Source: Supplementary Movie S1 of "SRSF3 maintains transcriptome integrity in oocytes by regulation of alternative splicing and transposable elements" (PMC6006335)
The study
The authors delete the gene for the RNA-binding protein SRSF3 in mouse oocytes, using Zp3-Cre and a floxed Srsf3 allele, and ask what the maternal protein does in the oocyte.

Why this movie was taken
It is the control for the live imaging of mutant oocytes. A fully grown germinal vesicle (prophase I-arrested) control oocyte was injected with RNAs for EB3-mEGFP (microtubules, green) and H2B-RFP (chromosomes, red here) and imaged by 3D time-lapse spinning-disk confocal microscopy (63x objective) during in vitro maturation. The exact control genotype is not stated. Left panel: the two fluorescence channels merged, labelled "Ctrl". Right panel: what appears to be the transmitted-light view of the same oocyte. The clock at top left reads hours:minutes, from 00:00 to 22:10; 134 frames over this time suggest about 10 min per frame. No scale bar is visible in the frames seen.

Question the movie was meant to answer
How do the nucleus, chromosomes, microtubules and overall shape of a control oocyte change, if at all, during in vitro maturation, and when?

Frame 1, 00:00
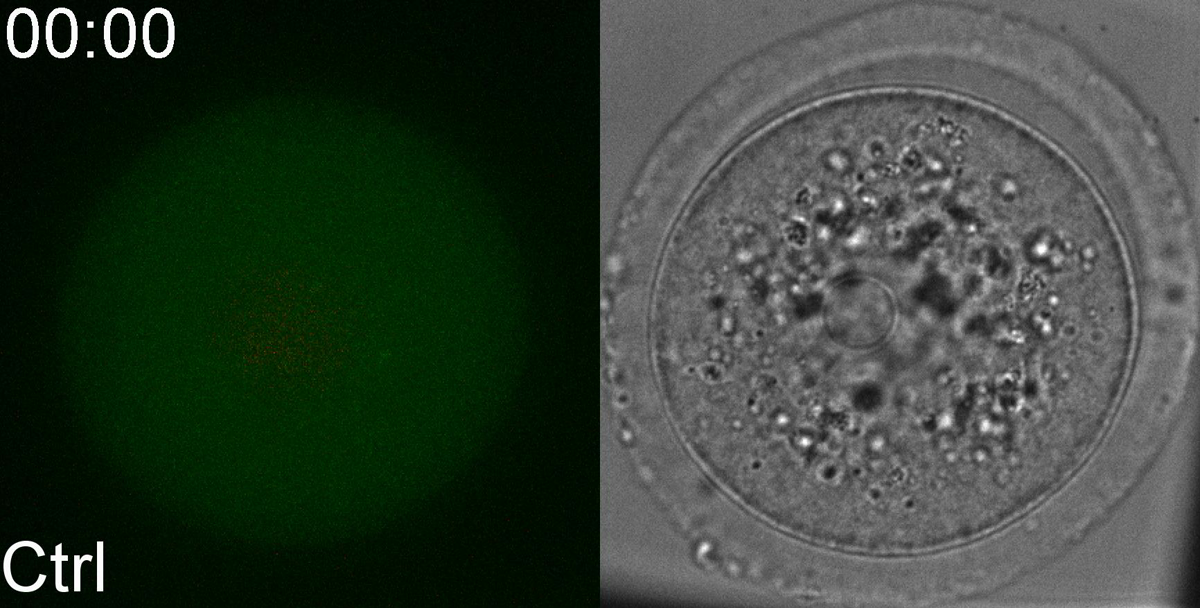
This fully grown mouse oocyte is still in prophase I, with its nucleus (germinal vesicle) intact. In transmitted light a smooth, round body, probably the nucleolus, lies near the cell centre. Sparse H2B-RFP fills a wider area around it, about the size expected for the whole nucleus, and resolves no individual chromosomes. EB3-mEGFP already fills the cytoplasm evenly, so its injected RNA has been translated, but it marks no spindle; one tiny speck near the nucleus might be a microtubule-organizing centre. H2B-RFP is dim, perhaps because little has yet accumulated and because the chromatin is still spread through a large nucleus. The cell is round inside its zona pellucida, and no polar body is visible.

In mouse oocytes generally, high cAMP keeps CDK1 inactive and holds this arrest. Once released, CDK1 activates, the nuclear envelope breaks down and the bivalents condense. Because the oocyte lacks centrioles, many organizing centres and chromosome-driven microtubule assembly build the spindle, which actin moves to the cortex so that division yields a small polar body and a large egg. Transcription is largely silent by now, so these steps depend on stored maternal RNAs, whose processing during growth could require SRSF3. This control sets the normal timetable against which mutant oocytes can be judged.

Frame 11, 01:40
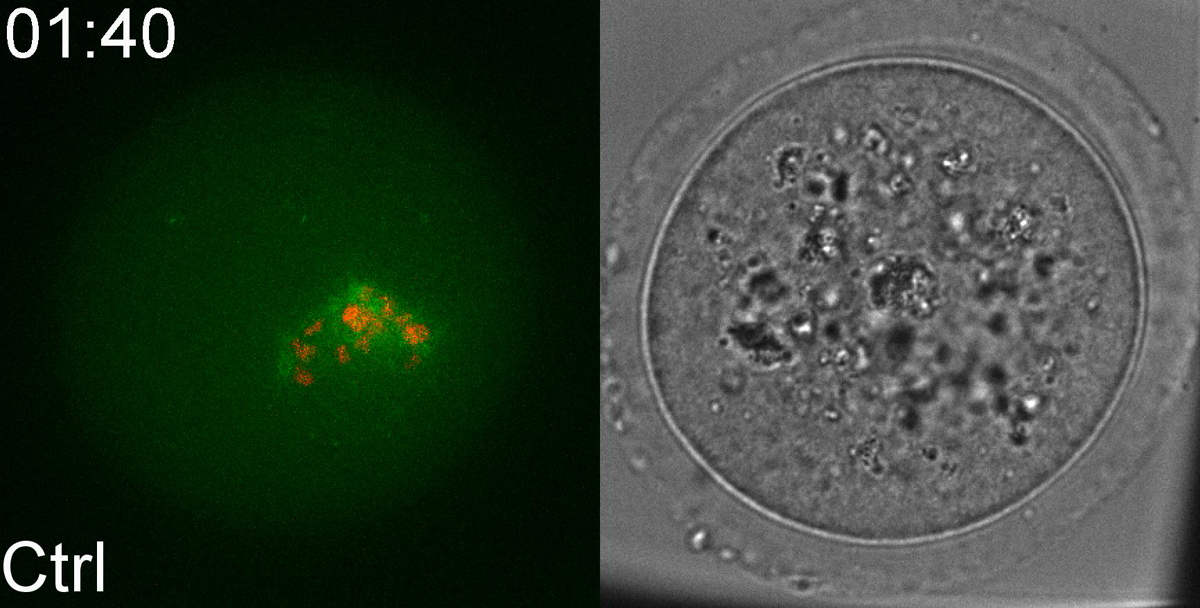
The oocyte has left prophase arrest and entered meiosis I, presumably because falling cAMP let CDK1 activate. Its nucleus first moves off centre: within 10 minutes the nucleolus and the H2B-RFP area shift by about a fifth of the cell's radius. At 00:20 the nucleolus is still visible while H2B-RFP resolves into faint threads; by 00:30 the nucleolus is gone and the chromatin forms denser clumps about 0.3 of a radius from the cell centre, placing nuclear envelope breakdown at about that time, though the envelope itself is unlabelled. The chromosomes then draw together into a crescent by about 01:10, and by 01:40 they have loosened into separate compact bodies, probably bivalents or small groups of them.

EB3-mEGFP concentrates into a bright focus at the nuclear edge by 00:10, before breakdown, supporting the earlier guess of an organizing centre; two fainter foci lie over the nucleus. The foci later give way to a diffuse microtubule cloud around the chromosomes. In other mouse oocytes organizing centres are stretched and fragmented around envelope breakdown (PMC4501430), and chromatin-driven (Ran-GTP) assembly probably adds to the cloud here. A few distant specks may be cytoplasmic organizing centres. No bipolar spindle exists yet, and the cell remains round without a polar body.

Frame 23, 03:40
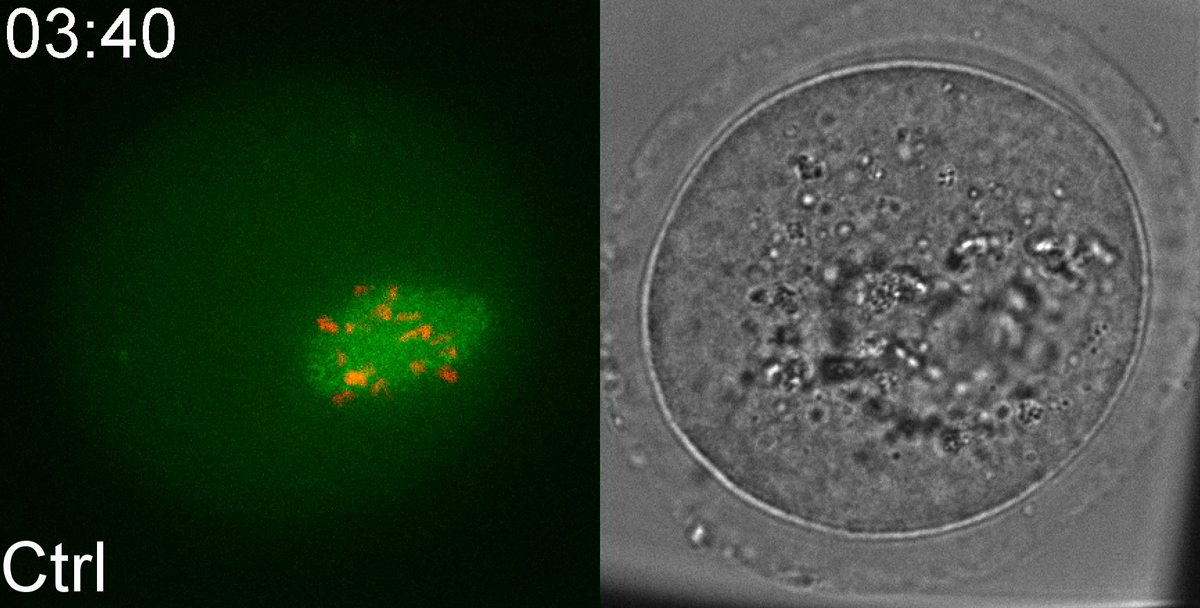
The oocyte is in prometaphase I, turning its microtubule cloud into a spindle while the bivalents separate from one another. From 02:00 to 02:40 the EB3-mEGFP mass brightens, enlarges and elongates, absorbing a straggling group of chromosomes at one end. This fits continued chromatin-driven nucleation, with motors such as kinesin-5 probably pushing antiparallel microtubules apart.

H2B-RFP now resolves some 15 or more bodies, close to the 20 bivalents expected given overlap. Between 02:40 and 03:20 many sit at the edges of the mass, as in other mouse oocytes, where bivalents are pushed to the surface of the early spindle before congressing. By 03:40 the end nearest the cortex is chromosome-free and tapering, an early sign of bipolarity, but the other end is not clear and no metaphase plate exists.

In transmitted light, granules are excluded from the spindle region. The mass's centre moves outward from about 0.3 to 0.4 of the cell's radius over these two hours, and its gap to the nearby cortex narrows by about a quarter, partly because it elongates. This could be the start of cortical migration, but one projected view cannot show whether the movement is directed. No polar body has formed.

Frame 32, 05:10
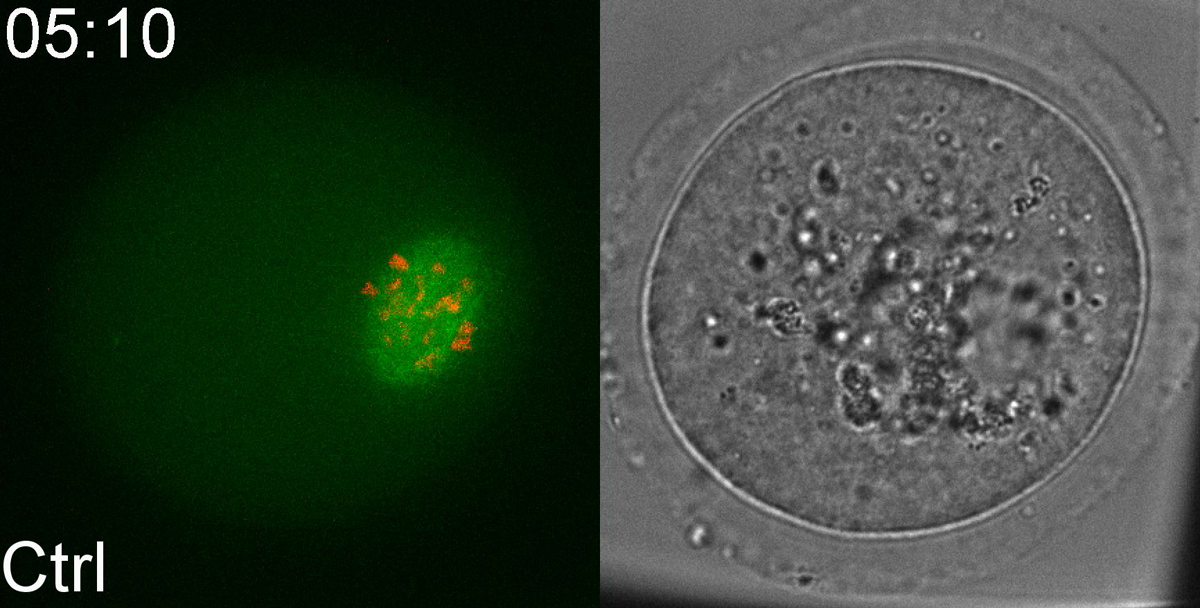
The oocyte is still in prometaphase I, but its spindle is becoming bipolar. By 04:10 to 04:20 the EB3-mEGFP mass is an elongated barrel with both ends largely free of chromosomes, where earlier only the cortex-facing end was. The bivalents occupy a broad middle zone, several still on the barrel's flanks, and they change places from frame to frame. This fits attachments being made and corrected, probably with kinesin and dynein motors tugging at kinetochores. No tight metaphase plate has formed, consistent with the hours-long prometaphase typical of mouse oocytes.

From about 04:20 the spindle reorients: its long axis, first pointing toward the nearby cortex, lies roughly parallel to it by 05:10. It also looks shorter, from tilting in depth, remodelling, or both. Its centre shifts modestly cortexward, but mainly because the inner end swings round while the cortical gap changes little, so this is not yet clear pole-first migration. Cytoplasmic actin could be turning it. The cell remains round, without a polar body.

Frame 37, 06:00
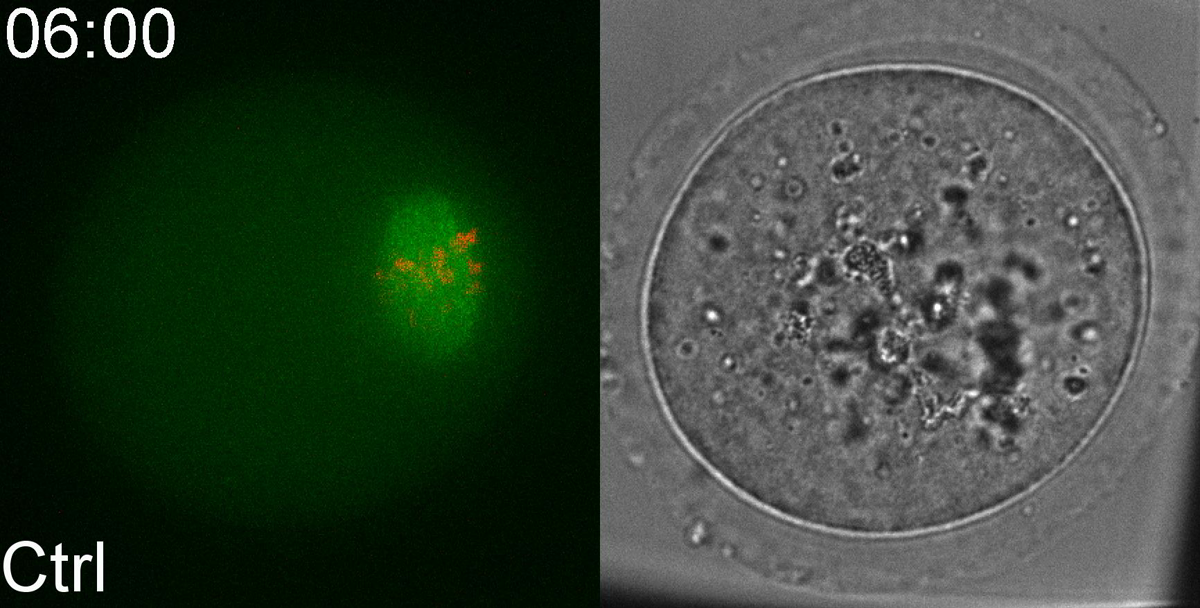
The bivalents are gathering toward the spindle's middle, taking the oocyte into late prometaphase I. Through 05:50, H2B-RFP bodies still lie scattered over a compact EB3-mEGFP mass, some at its edges. By 06:00 most form a loose, uneven band across a longer barrel whose two ends are largely free of chromosomes, though a few stragglers sit off the band. Kinetochore motors and chromosome-arm forces probably drive this congression.

The abruptness of the change, within one 10-minute step, suggests that rotation contributes too: a spindle tilted in depth would look short with its chromosomes spread out, then long with a band once it swings into the image plane. That favours tilting as part of the shortening noted at 05:10.

The spindle's long axis is now almost parallel to the nearby cortex. The gap between them hardly changes in this interval, but the spindle's centre lies just over half the cell's radius from the centre, against less than a third at 01:40, so it has moved outward in this view. What moves it is not shown. Cytoplasmic granule clusters keep rearranging, suggesting active cytoplasmic stirring, while the cell stays round without a polar body.

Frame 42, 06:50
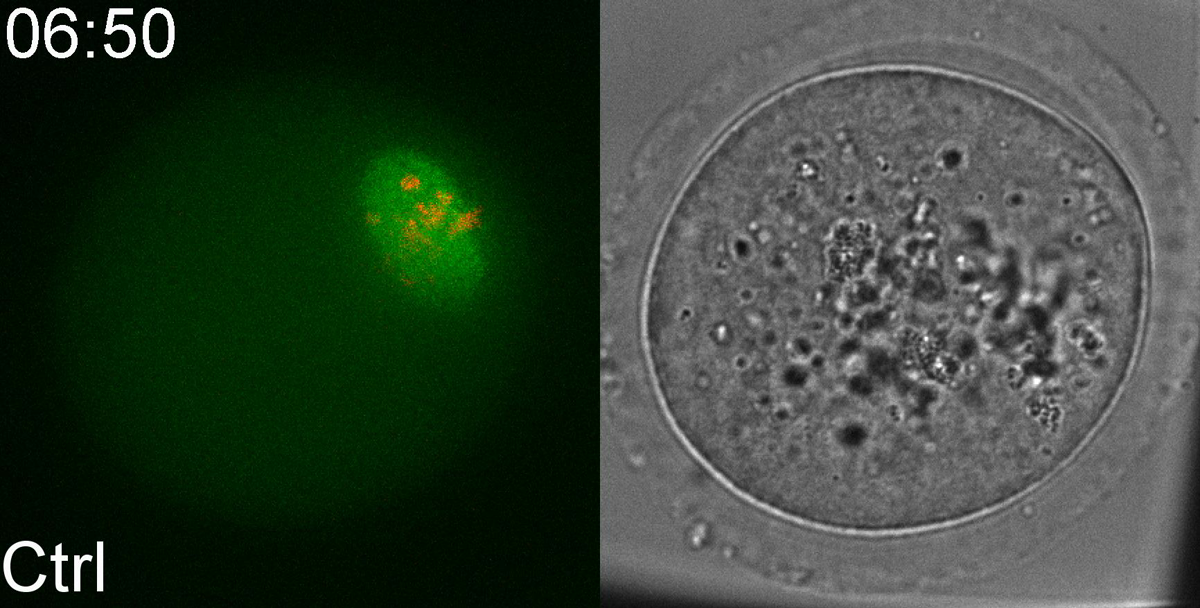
The oocyte remains in prometaphase I, without a stable metaphase plate. The bivalents hold an uneven band through 06:30, but by 06:40 they are spread over much of the spindle, with at least one near a pole at 06:50. The alignment seen at 06:00 was therefore provisional or partly a matter of viewing angle. Bivalents are probably still correcting their attachments, though spindle tilt could also blur a band.

The spindle travels along the cortex by roughly a tenth of the cell's diameter, about 20° of arc, and its axis turns by about 25°, staying roughly parallel to the surface. Several granule clusters drift around the cell in the same direction, while marks on the zona stay put. The oocyte may therefore be rolling inside its zona, or its cytoplasm circulating, carrying the spindle along. Actin-driven flow is possible but untested here. The spindle also creeps outward, its gap to the cortex narrowing by nearly a fifth, which sliding or rolling within the image plane would not produce. No polar body has formed.

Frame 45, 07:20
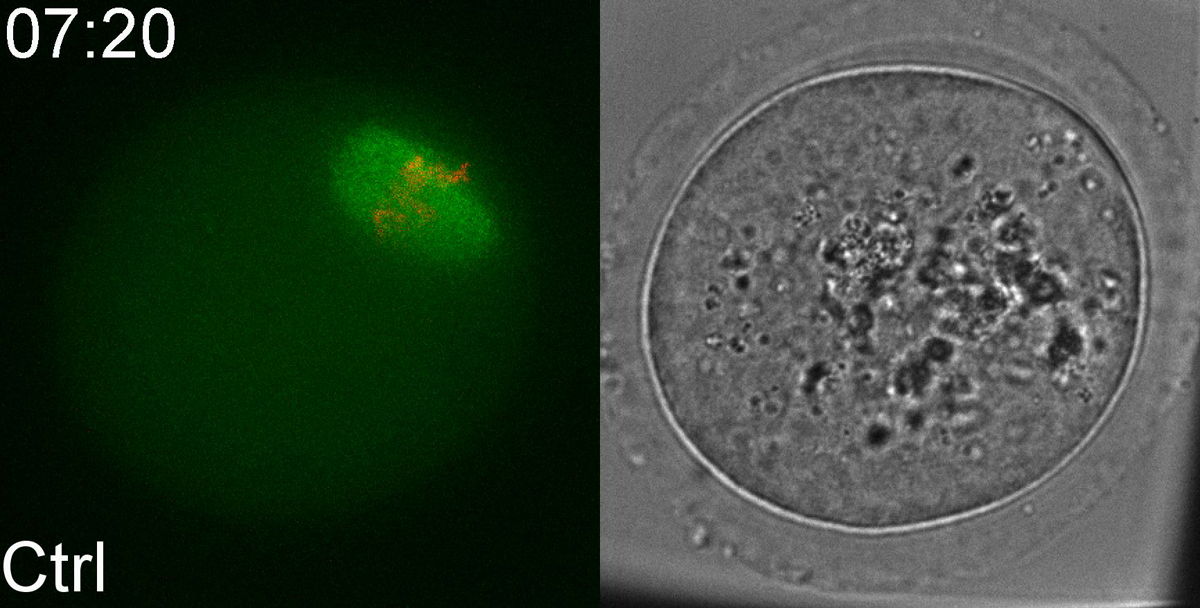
The bivalents are congressing again, and the oocyte is in late prometaphase I with a forming metaphase plate. The scattered arrangement of 06:50 closes up within 10 minutes, and the H2B-RFP bodies then form an irregular band across the spindle's middle through 07:20, leaving both EB3-mEGFP ends free. More bivalents have probably achieved balanced pulling from both poles. The band is still ragged, with a clump at the spindle's cortex-facing edge, so alignment is incomplete. It could loosen again, as it did after 06:00.

The spindle also looks about a tenth longer and turns by about 25°, while its centre travels only about 12° along the cortex, leaving its axis within roughly 15° of parallel to the surface. Since the cell's round outline is unchanged and nearby granule clusters drift the same way, cell rolling or cytoplasmic flow could carry it, but the extra turn suggests some rotation of the spindle itself. Untilting could explain both the lengthening and part of the clearer band. The centre shifts only slightly farther outward, and no polar body has formed.

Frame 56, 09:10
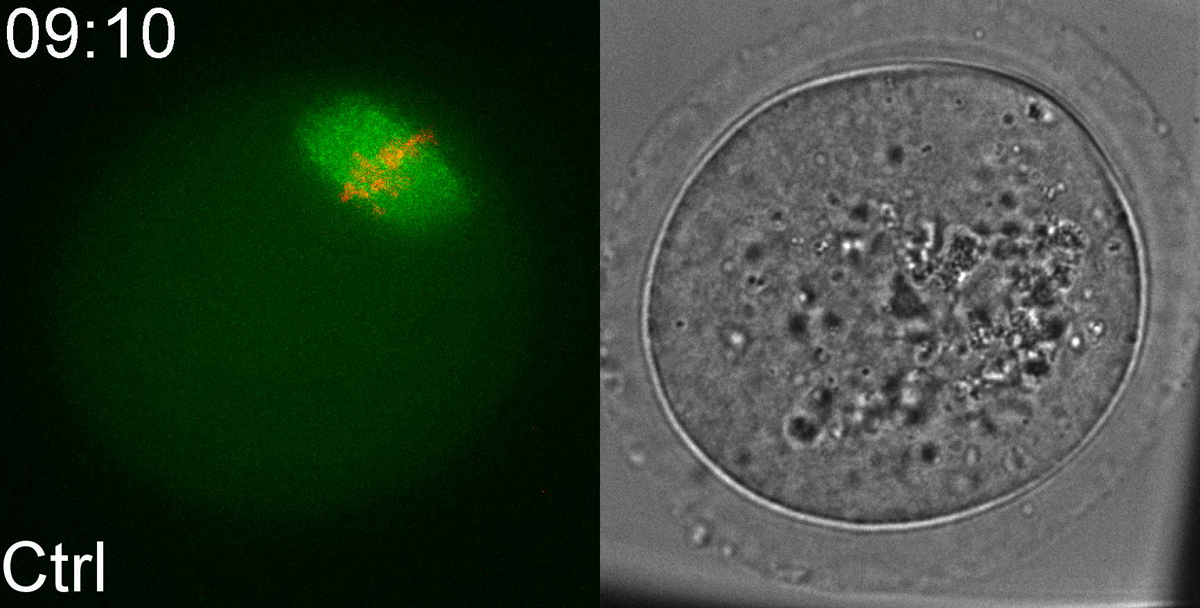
The bivalents have formed a sustained, though still ragged, metaphase plate, so the oocyte is at or close to metaphase I. Unlike the bands after 06:00, this H2B-RFP band persists across the spindle's middle. It tightens to its narrowest around 08:10 and stays narrow until about 09:00, loosening a little by 09:10, while both EB3-mEGFP ends stay free of chromosomes. A small body just off the inner end of the band from 08:20 may be a late-aligning bivalent. Most kinetochores probably now feel balanced pull, but no separation is visible, so the cohesin along the chromosome arms is presumably still intact.

The spindle wavers, then slides along the cortex, mostly after 08:30. Its axis barely turns, which weakens pure cell rolling as the explanation. It now lies almost parallel to the surface, with the plate's outer edge close to the membrane. From 07:40, that cortex looks flattened and slightly withdrawn from the zona, possibly because nearby chromatin is remodelling cortical actin through Ran-GTP. There is still no polar body.

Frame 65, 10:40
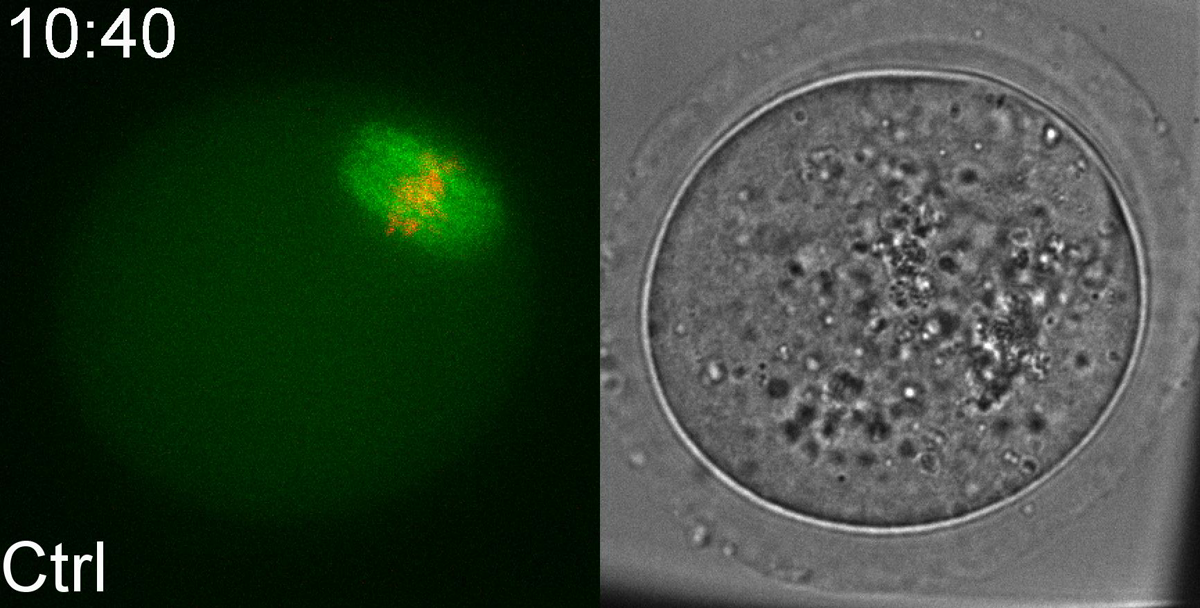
The oocyte is holding at or close to metaphase I, keeping its bivalents at the spindle's middle without separating them. The H2B-RFP band opens into distinct bodies at 09:20, with one clearly off it toward a pole. It draws into a tighter cluster by 10:10, then stays uneven through 10:40. Bivalents are probably still oscillating and correcting attachments, although viewing angle could add to the apparent loosening. With the spindle's length little changed and both ends still free of chromosomes, there is no sign of anaphase. The APC/C is probably already at work unseen: in other mouse oocytes cyclin B1 destruction begins before alignment is complete, though the CDK1-bound pool goes only during metaphase (PMC6416240).

The spindle now slides back along the cortex, reversing its earlier drift by about 15–18°, largely after 10:20, and returns close to where it lay at 07:20. Its axis stays within about 15° of parallel and its distance from the surface is unchanged, so it is held near the cortex but free to move along it. The adjacent cortex stays flattened, consistent with the chromatin effect suggested earlier, but actin is not labelled. Granule clusters regroup deeper in the cell without simply following the spindle, fitting cytoplasmic stirring better than whole-cell rolling. No polar body has formed.

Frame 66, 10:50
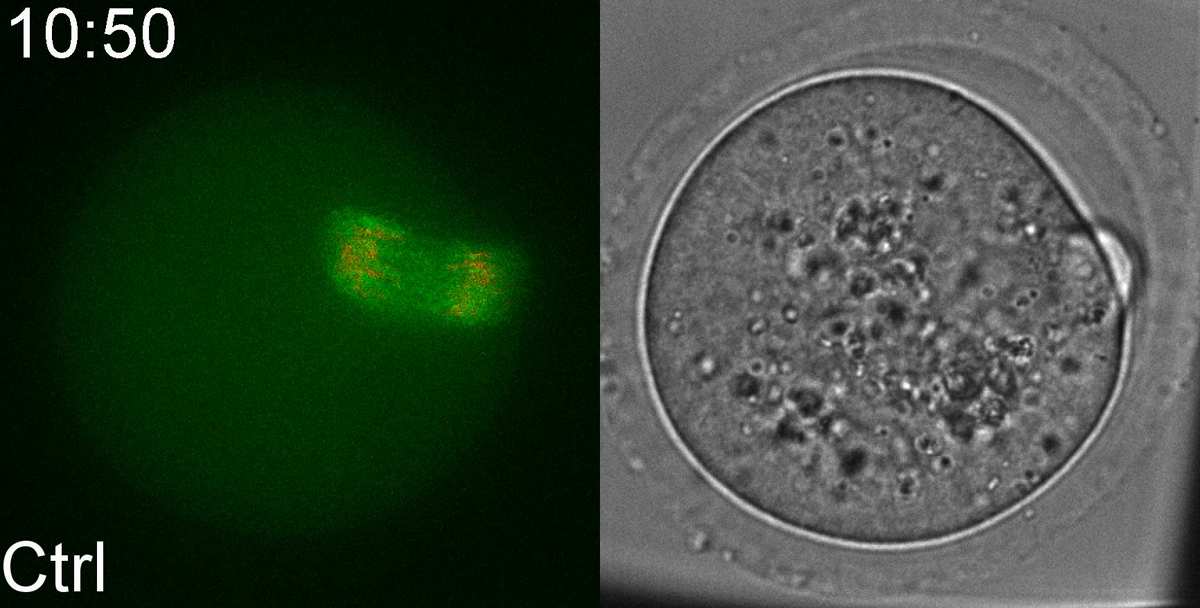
The oocyte has entered anaphase I, separating its homologous chromosomes within one 10-minute step, a little over 10 hours after envelope breakdown. H2B-RFP now forms two well-spaced groups near opposite spindle ends, with chromosome arms trailing inward, as expected if kinetochores lead. Separase has probably cut the cohesin along the arms, letting homologs part while centromeric cohesin keeps sisters paired.

The spindle lengthens by about a quarter, probably by antiparallel sliding, and EB3-mEGFP still bridges the chromosome groups. The whole spindle also relocates: its centre moves about 25° around the cell, by roughly a sixth of the cell's diameter, while its axis turns only 15–20°. Its outer end slides along the cortex and its inner end points deeper, so the spindle changes from nearly parallel to steeply oblique, over 50° from parallel. Granules near it shift the same way, so cytoplasmic flow or partial turning of the egg could help. A small bulge appears beside the outer end, next to a straightened cortex. Actomyosin contraction and local cortical softening could drive it, as could actin pushing the spindle outward, which in other mouse oocytes starts when CDK1 is inactivated (PMC6168559). No body has pinched off yet.

